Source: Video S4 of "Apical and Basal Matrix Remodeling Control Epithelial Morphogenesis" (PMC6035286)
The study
The authors image Drosophila wings, legs and halteres in the first hours after puparium formation (APF), live and fixed, to study how these epithelia change form and how individual cells, the extracellular matrix and Myosin-II behave during that time.

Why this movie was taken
It is one of several close-up views of wing epithelial cells in the early part of this period, in wing discs with no drug treatment described. E-cadherin-GFP marks the apical cell junctions, shown here in inverted grey (dark = more signal), so cell outlines are dark and cell interiors pale. Single panel, apical sections, wing disc dissected and cultured ex vivo at room temperature. Filming starts at 4 h 30 min APF. The printed clock runs from 00:00 to 00:30, read as hours:minutes; the methods give one stack every 5 min, which fits the 7 frames. Scale bar 5 µm (grey bar, top right). The directions of the wing axes are not labelled in the frames.

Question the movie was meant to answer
What happens, if anything, to the apical outlines of individual wing cells over this half hour?

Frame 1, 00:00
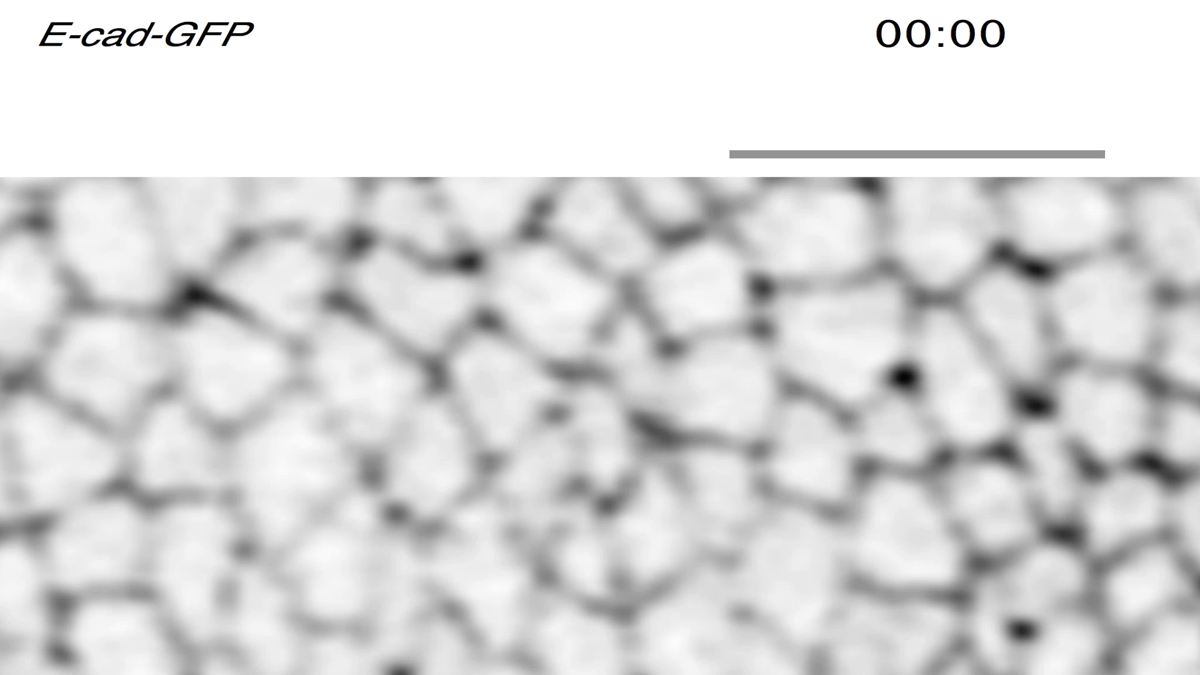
The wing at this stage is a folded epithelial sheet that is everting and lengthening into a flat appendage. Its cells are tall and narrow, and an apical belt of adherens junctions joins them to their neighbours. E-cadherin holds cells together across this belt and, through catenins, couples it to actin and Myosin-II, so the junctions carry tension as well as adhesion. Extracellular matrix covers both faces of the sheet and can resist changes in its shape. A sheet like this can lengthen if its cells stretch, flatten, divide in an oriented way or swap neighbours. Following individual outlines for half an hour should help to separate these options: neighbour exchange would show as one junction shrinking to a point and a new one growing, whereas flattening would enlarge apices without changing contacts.

At 4 h 30 min APF the cells are tightly packed, with polygonal apices only about 1–2 µm across, as expected for columnar cells. Most apices are not strongly elongated, but their sizes and side numbers vary, so the packing is irregular. E-cadherin is concentrated at many vertices and short contacts, including both ends of one slender cell. These are possible sites of junction remodelling, though a single frame cannot show whether any contact is shrinking or growing.

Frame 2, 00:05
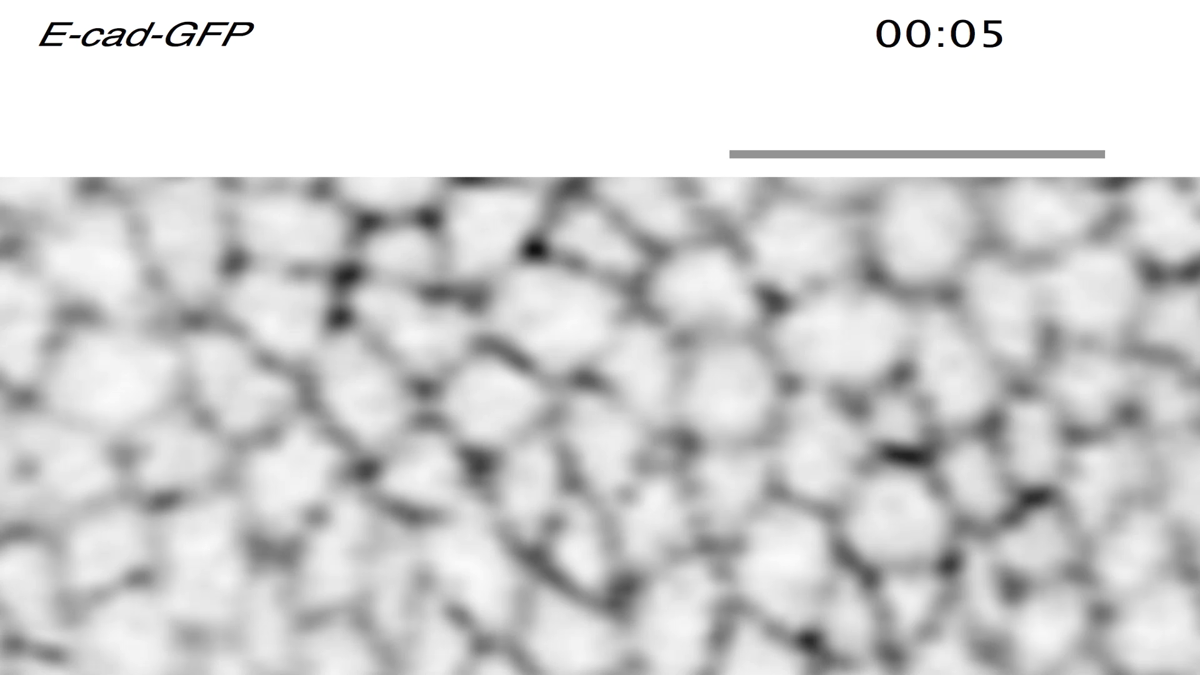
The wing cells have begun to narrow their apices together while each also changes form on its own. The patch is about 9% shorter along one axis and almost unchanged across it, and the typical apex has lost about a tenth of its area, the opposite of flattening. Cortical contraction or compression by surrounding tissue could do this; a slight tilt of the sheet would look the same. Within that trend, the slender cell noted earlier has become shorter and broader at unchanged area, its neighbour on one side has narrowed from nearly square to oblong, and a small nearby cell has lost about a third of its apex. A minority of apices grew, so cortical tension, probably from actomyosin, differs from cell to cell; Myosin-II is not shown here.

E-cadherin shifts too: the spot at one end of the slender cell fades, and a dense band now lies along the edge of the small cell. This could be junctional material crowding as a contact shortens, or clustering and turnover. The slender cell appears to keep the same neighbours, so the shape change has not required an exchange there.

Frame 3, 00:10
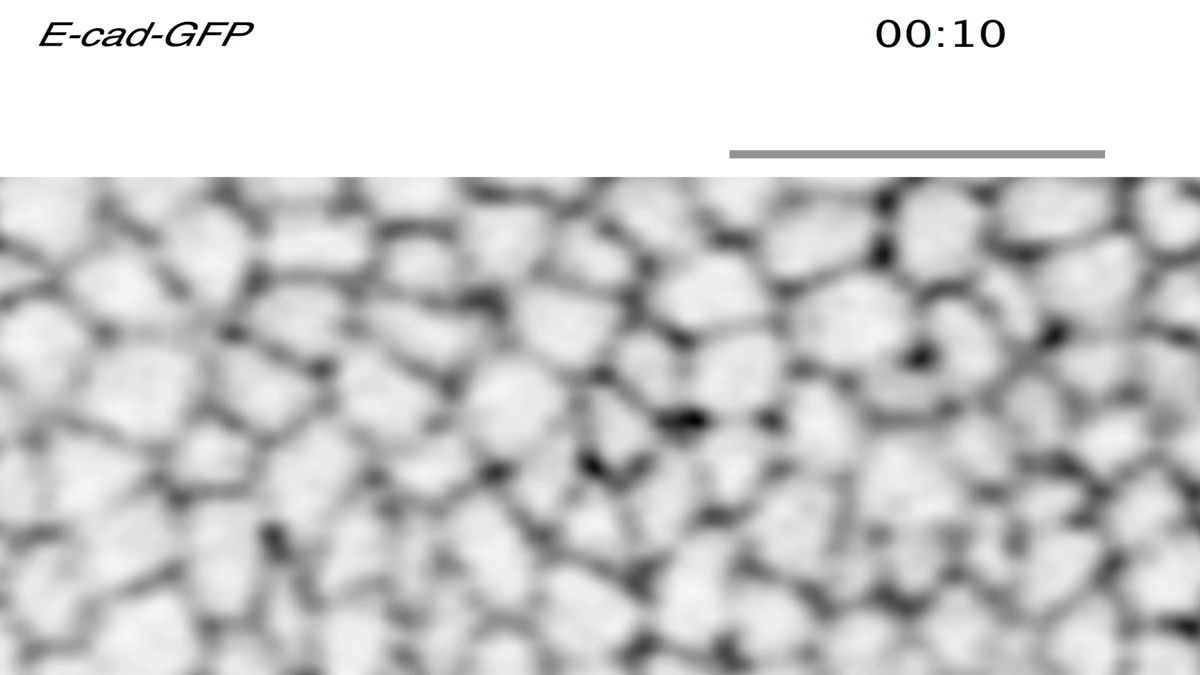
The wing cells keep losing apical area as a group: the patch is a further 10% shorter along the same axis, and about four in five of the apices I can follow are smaller than five minutes ago. The narrowing therefore looks sustained, with individual fluctuation laid over it. The small cell has spread into a flattened crescent at nearly the same area, so it has changed form without regaining its apex. It still appears to sit between the same neighbours, so it has not been squeezed out, although its greyer interior may mean part of it lies off the plane. The round cell beside it has broadened slightly and become more angular, while a cell two places away has narrowed to a sliver. Growth beside narrowing suggests cells also trade apical area locally, probably as cortical actomyosin tension rises and relaxes.

E-cadherin is just as changeable. The dense band along the small cell has thinned and a compact spot now marks its opposite side, with new accumulations elsewhere. This weakens the idea that the band marked a contact on its way to collapse; local clustering and turnover fit better. I cannot identify a completed neighbour exchange, though some blurred contacts remain ambiguous.

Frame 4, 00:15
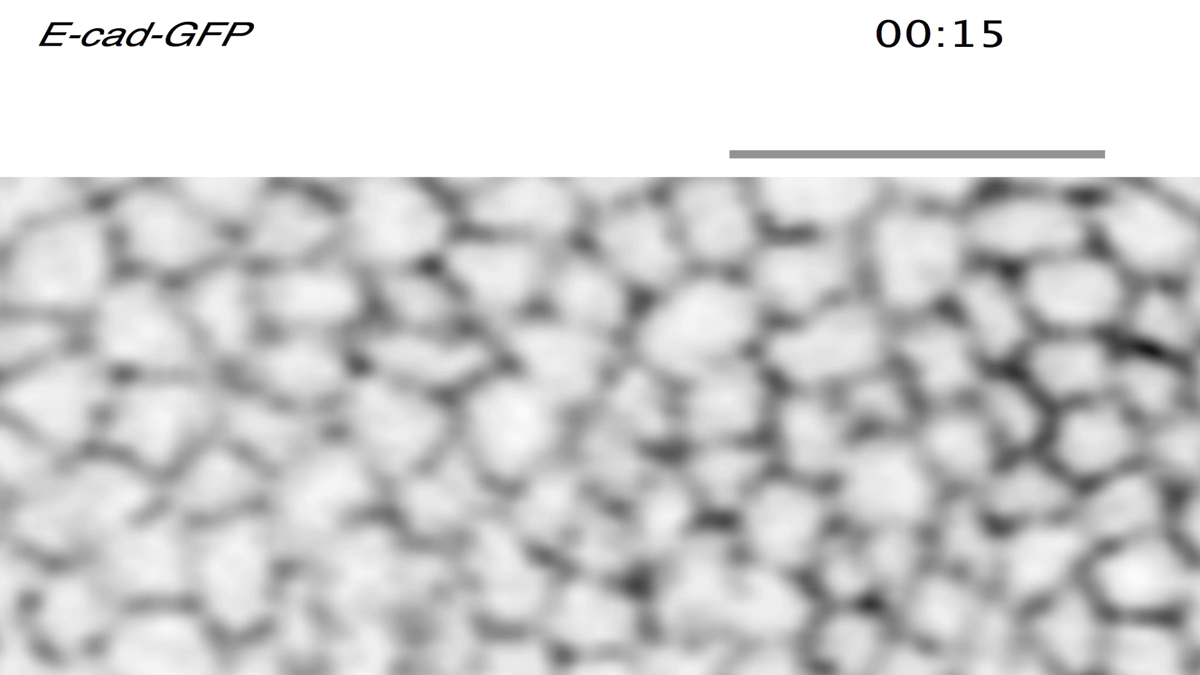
The wing cells go on narrowing at much the same pace: the patch has shortened by another 9% or so along the same axis, now about a quarter since the start, and for the first time it is also slightly narrower across. More cells come into view at one edge as the tissue draws in. Many cells, including the large one next to the small cell, have flattened in that direction. Cortical contraction or compression by surrounding tissue could do it, but so could progressive tilting of a curved sheet, which would foreshorten the cells, and blurring in places fits a changed section. Single apices still vary on top of the trend: the sliver cell has partly reopened, the angular cell beside the small one has shrunk again, and the slender cell followed from the start, rounded a moment ago, has narrowed to a crescent.

E-cadherin has also redistributed. The compact spot by the small cell and several others have dispersed, while denser signal now lines contacts beside the crescent-shaped cell, consistent with clustering and turnover. The cells I can follow appear to keep their neighbours, so I see no clear exchange.

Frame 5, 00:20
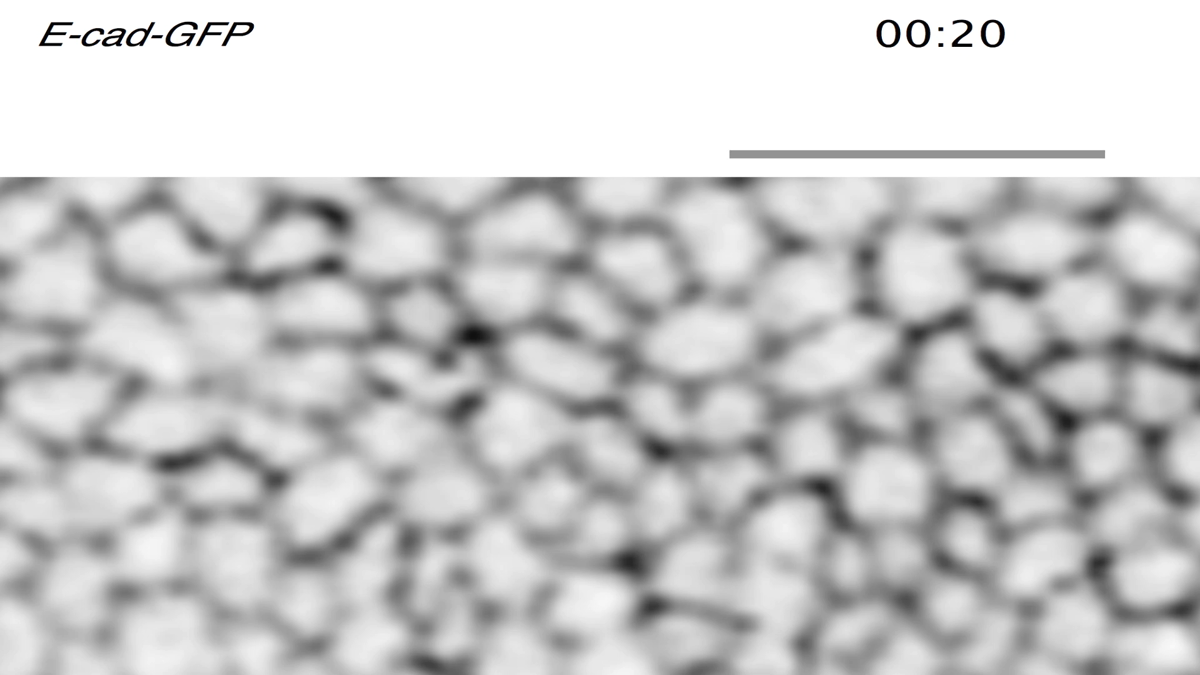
The wing cells keep narrowing without a pause: the patch shortens by a further 8% along the same axis, to about two thirds of its starting length, and does not change across it. More than four in five of the apices I can follow are smaller than five minutes ago, and many are now oblong ovals along the same direction. Both halves of the patch shorten alike, as tilt or broad compression would predict, yet a few apices have widened beside others that shrank, so some true cell deformation is probably added, from local actomyosin contraction or pressure from adjacent tissue. Many outlines are also crisper, making blur a weaker explanation.

E-cadherin remains mobile: new dense patches border one curved, elongated cell, whose apex looks pinched, while the dense arc beside the crescent-shaped slender cell has broken up. The darkest patch lies where the curved cell and three neighbours nearly meet. That is the arrangement expected midway through a neighbour exchange, but the curved cell and one of these neighbours seemed to share a short contact here in the two earlier frames as well, so clustering at a short, persistent contact fits better. No new junction is visible there.

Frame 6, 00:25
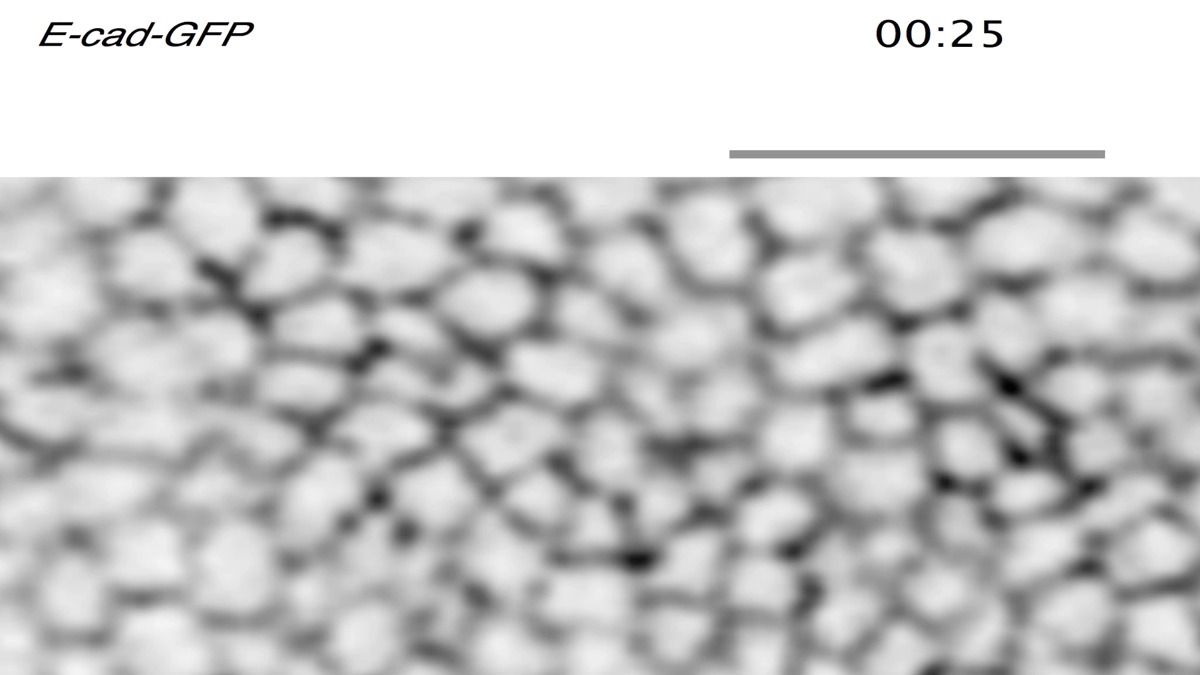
The shortening is slowing: the patch loses only about 4–5% along its axis, roughly half the earlier rate, and again nothing across, so whatever draws the cells in is weakening or being resisted. It has not rebounded, while single apices keep remodelling within it. Around the curved cell, the small rounded neighbour has stretched into an oblong, the cell beside it has broadened, and the one beyond has narrowed. The curved cell still looks pinched into two lobes. Such local trading fits cortical tension, probably actomyosin-driven, varying from cell to cell.

The E-cadherin patch at the near-fourfold meeting has given way to a band running between the broadened cell and the curved cell. These two seemed to share a short contact there before, so an existing contact lengthening is a simpler reading than a completed exchange. A new dense spot has formed at the curved cell's other end. Elsewhere, E-cadherin has built up in several dense segments around the slender cell, whose apex has narrowed further but stays open.

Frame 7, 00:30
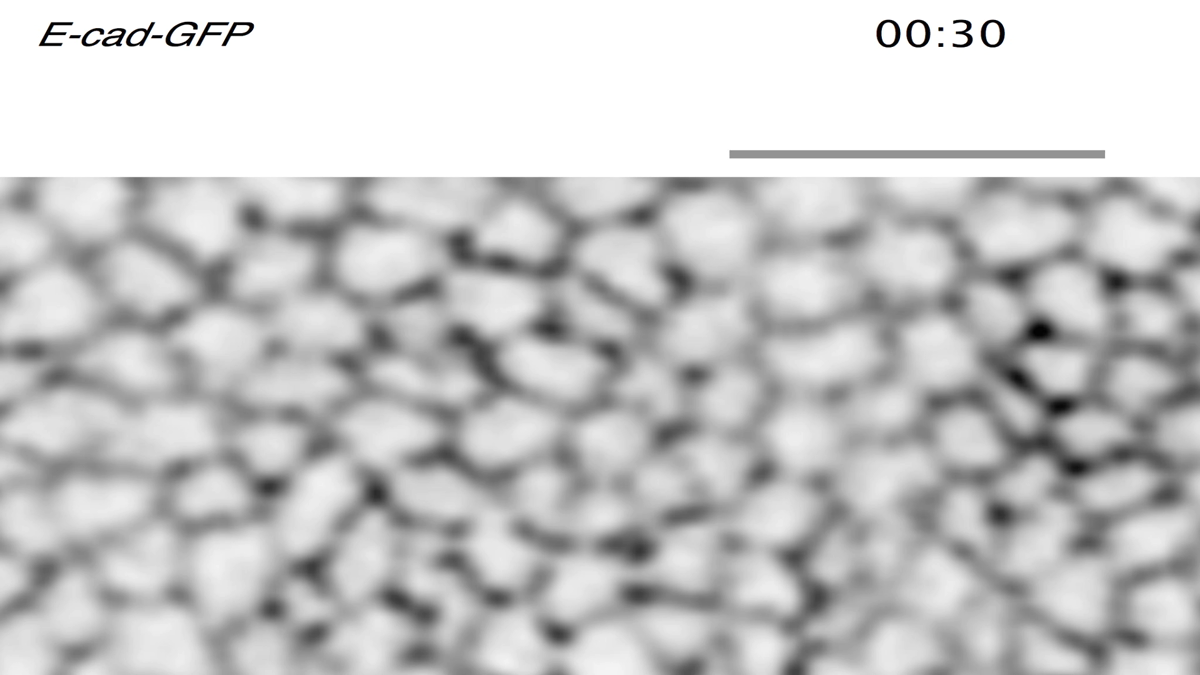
The wing cells have stopped narrowing: in these last five minutes the patch neither shortens nor rebounds and the typical apex keeps its area, while single apices still remodel. The curved cell has lost most of its pinch, though a faint waist still marks two lobes, while the neighbour that had become oblong is smaller and greyer. The dense band beside it remains and no new contact is clearly resolved, so the case for an exchange there is weak.

Around the slender cell, one neighbour has become wedge-shaped and the wide cell beyond it has rounded up. E-cadherin there has shifted from continuous segments towards compact spots at three-cell meeting points, and the spot at the slender cell's end has dispersed. Two cells now face each other closely across the dense band at its other end, where it barely touches the cell beyond; an exchange could be under way there, but the band hides which pair is joined.

Overall, the patch has shortened by about a third along one axis, mostly at a steady pace over the first 20 minutes, and the cells I can follow have typically lost almost 40% of their apical area with little sign of changing neighbours. Uneven actomyosin tension probably drives the individual fluctuations; contraction, tissue compression or tilt may explain the shared narrowing.

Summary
The wing is a folded epithelium of tall, narrow cells joined apically by E-cadherin belts. These belts link to actin and Myosin-II, so each apex balances its own tension against its neighbours. Over this half hour the main change is a shared, directional narrowing of the apices. From 00:00 to 00:20 the patch shortened by about 8–10% every five minutes along one axis; it slowed to 4–5% by 00:25 and stopped by 00:30. In all it lost about a third of its length along that axis and only about 7% across. Among 30 cells followed throughout, 27 lost more than a fifth of their apical area, and the median fell from about 1.7 to 1.0 µm². The cells became relatively longer along the other axis, although stretched-looking lettering makes absolute proportions uncertain. Individual outlines also fluctuated on top of this trend, and dense E-cadherin patches formed and dispersed within 5–10 minutes. No neighbour exchange is confirmed. Uneven actomyosin tension probably drives the individual changes; contraction, compression or tilt may explain the shared narrowing.

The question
The movie answers the question largely. Apical outlines do change: most cells narrow progressively along one axis, as frames 00:00, 00:10 and 00:20 show, then hold their size from 00:25 to 00:30. Apices do not expand, so there is no sign of general flattening in this half hour. Because the cells followed largely keep their neighbours while the patch shortens, cell shape change accounts for most of what is seen here. In wing eversion as a whole, cell rearrangements contribute more than changes in cell elongation (PMC11637009), so this small patch need not represent the wing. Two near-fourfold meetings remain ambiguous, and blurred regions and five-minute gaps could hide exchanges. Without labelled axes, the shortening cannot be related to wing elongation, and tilt could mimic part of it.

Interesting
1. Dense E-cadherin recurs around the same slender cell (00:00, 00:15, 00:25, 00:30), although single spots turn over quickly. By 00:30 two of its neighbours face each other across a dense band at its end. This could be a zone of higher tension or a slow neighbour exchange. I am moderately sure of the pattern, not of its cause. Myosin-II imaging, FRAP, laser cutting of these junctions and faster filming would test it.

2. The patch shortened steadily for about 25 minutes, then stopped. A wider-field companion movie of the wing changes by no more than about 2% per interval, so this looks local. A sheet that began face-on would have to tilt by about 50° to look this foreshortened, so tilt alone seems demanding but is not excluded. I am confident of the apparent shortening, less so that it is all true deformation. Full-depth, faster stacks with surface-corrected cell areas would separate these.

3. A very small apex lost about a third of its area by 00:05, then roughly held its size while its neighbours kept shrinking. That argues against extrusion in this window and suggests it resists the shared narrowing. My confidence is low, since part of it may lie off-plane. Membrane labelling through the full cell height, a caspase reporter and longer tracking would help.

